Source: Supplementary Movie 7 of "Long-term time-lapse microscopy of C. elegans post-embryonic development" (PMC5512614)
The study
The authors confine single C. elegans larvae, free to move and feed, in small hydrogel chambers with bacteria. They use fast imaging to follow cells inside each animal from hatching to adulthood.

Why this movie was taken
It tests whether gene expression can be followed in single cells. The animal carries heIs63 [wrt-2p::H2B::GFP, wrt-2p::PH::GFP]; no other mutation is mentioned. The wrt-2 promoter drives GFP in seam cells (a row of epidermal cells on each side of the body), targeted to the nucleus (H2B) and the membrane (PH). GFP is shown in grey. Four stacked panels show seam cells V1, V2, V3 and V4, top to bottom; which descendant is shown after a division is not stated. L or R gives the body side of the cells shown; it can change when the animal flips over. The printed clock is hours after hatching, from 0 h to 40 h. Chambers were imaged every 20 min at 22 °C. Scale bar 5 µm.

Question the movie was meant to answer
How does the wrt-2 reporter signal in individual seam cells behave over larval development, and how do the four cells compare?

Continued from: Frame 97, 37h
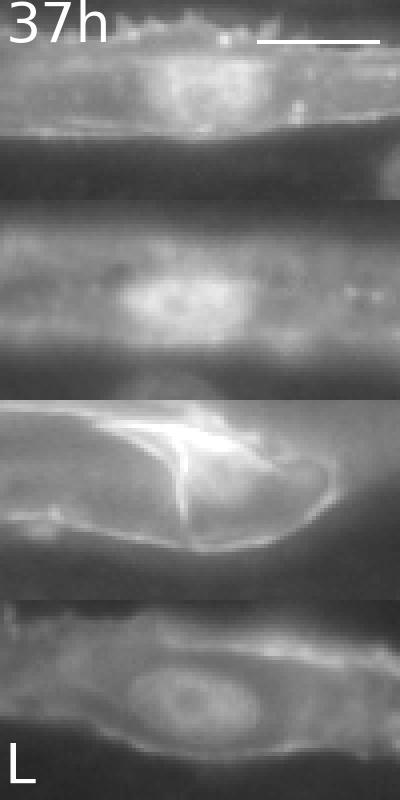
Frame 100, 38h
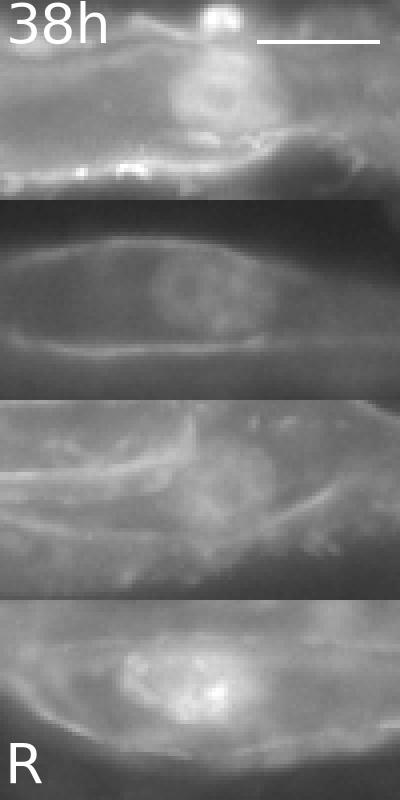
The seam cells now come down from the fourth wrt-2 pulse, most convincingly V2 and V3. On the left both have bright H2B::GFP early in the 37 h clock hour and lose roughly a third of it by its end. On the right at 38 h both are also dimmer than they were on that side late in the 36 h hour, so the fall spans both flanks. V2 keeps a crisp PH::GFP outline and visible nucleolus, so blur alone is an unlikely cause, though focus probably exaggerates the abrupt left-side drop. V1 dims on the left and V4 holds steady; both look brighter on the right, but V1's surroundings brighten too, so neither shows a new burst. No cell divides, so this decline cannot come from mitotic dilution.

V1's spiked border smooths within 20 min on the same side, while V2's beaded edge appears and disappears. This favours passing puckering or focal changes over stable interdigitation with hyp7.

V3's nucleus is visible again, so every cell has one interphase nucleus. Left V3's crossing line persists but later stops short of the opposite border; a fold, a partly out-of-focus end wall or fusion in progress could explain it.

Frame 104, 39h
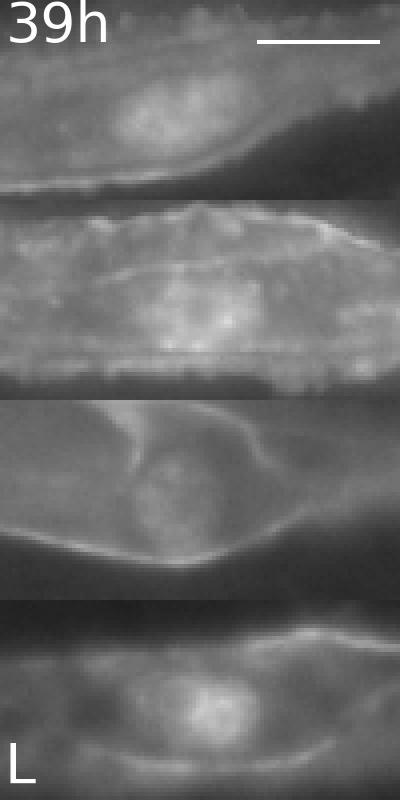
The seam cells appear to be settling into the low end of the fourth wrt-2 pulse, with no coordinated fifth onset. Earlier onsets spaced 6–9 h apart would put one at about 36–39 h. Adults do not moult, and in other work a short-lived wrt-2 reporter switches off before adulthood (PMC7282508), so its absence would fit a moult-linked rhythm, though it is too early to be sure. On the left, V3's H2B::GFP becomes dimmer overall, V1 flares for a single time point and falls back within 20 min, and V2 and V4 gain modestly at the end. V1's flare is too brief for histone turnover, so focus probably explains it; V4's nucleus is also blurred.

V3's crossing PH::GFP membrane, which nearly spans the cell at 38 h as a curved double line, then appears as a short stub on a triangular membrane patch for about 40 min on the same side. It had already looked cut short late in the 37 h hour before appearing long again, so its length depends on the plane in view. A fold, a tilted end wall or an overlapping cell end fits as well as a wall opening during seam fusion, and no cytoplasmic mixing is shown. Every cell keeps one interphase nucleus.

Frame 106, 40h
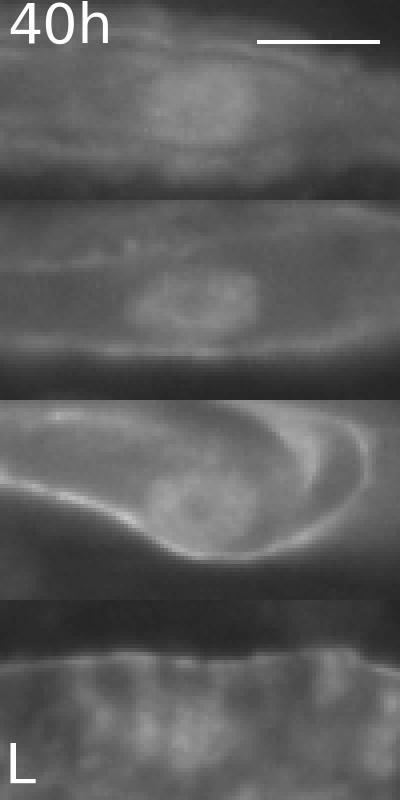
The seam cells end the movie at the low end of the fourth wrt-2 pulse, still without a shared fifth onset. V2's H2B::GFP stays bright late in the 39 h clock hour, then drops within 20 min to a faint ring around its nucleolus. That is too fast for turnover alone, so focus or exposure contributes. V1 dims and partly recovers, while V4's nucleus blurs into mottled signal, perhaps from deeper tissue, and can't be judged. V1–V3 show single interphase nuclei. Overall, V1–V4 shared four pulses, starting near 7, 16, 23–24 and 30 h, with small timing differences unresolved.

V3's membrane stub persists and looks longer rather than retracting, then a similar wedge appears on the opposite side of the nucleus, beside a rounded, closed PH::GFP border. The nucleus may have moved, or a different nucleus or focal plane may be in view. A wall being removed by seam fusion should not lengthen again, so a fold or overlapping cell end fits better; fusion remains unresolved.

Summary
Seam cells are stem-like epidermal cells that renew the larval epidermis by repeated division and help make each new cuticle. The wrt-2 reporter rose and fell in them four times. After a weak start, with sister-like pairs at 3 h marking the probable L1 division, and a low phase at 5–6 h, H2B::GFP rose from about 7 h, peaked near 11 h and fell as the cells divided. Paired, rounded cells at 11–13 h and V2's anaphase at 13 h fit the double round of early L2. Further rises began near 16, 23–24 and 30 h, with peaks around 17–18 and 25–26 h and a broad plateau at about 32–36 h. V1's metaphase-like plate at 19 h, and V1's anaphase with V4's dense plate at 26 h, show two further rounds, probably the L3 and L4 divisions; within each round V1–V4 divide about half an hour apart at most. No later mitosis was visible, and reporter faded from 37 h to 40 h. The likeliest driver is stage-linked promoter activity, blurred by GFP persistence and turnover. No moult was visible, so the moult link comes from other work (PMC7282508), and seam fusion was not resolved.

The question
The movie answers this partly. It shows clearly that wrt-2 reporter oscillates in single seam cells, in four pulses with onsets 6–9 h apart. The contrast between 5–6 and 11 h, 14 and 17 h, 22 and 25 h, and 29 and 32–33 h shows this best, and several rises repeat on both flanks. V1–V4 keep broadly the same time: all four nuclei brighten at 7 h and again by 17, 24 and 32 h. Small lags, such as V2's at 31 h, and amplitude ranks remain unresolved because focus, depth and body side change signal within 20 min. Promoter activity itself is inferred, from one animal.

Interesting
First, each division round at 11–13, 19 and 26 h came near a reporter peak and opened its decline. One developmental timer may order transcription and division, or mitosis may dilute GFP. The timing is clear in all three; the cause is not. The fourth pulse falls without any division, so dilution cannot be the only cause. Blocking seam division while recording a destabilised reporter would separate these.

Second, large ring-like nuclei beside seam cells, as near V1 at 24 h, carry H2B::GFP. They are probably hyp7-fated daughters that inherited it, perhaps after endoreduplication, but hyp7 could import or express it. I am moderately sure of their fate. Lineage tracing with a junction marker, DNA measurement and photoconverted histone would test this.

Third, H2B::GFP falls after 37 h without visible division, most convincingly in V2 and V3, which dim on both flanks. Excess histone might be actively degraded, but focus contributes, so confidence is low. Photoconverting H2B and measuring its decay in full z-stacks would tell.

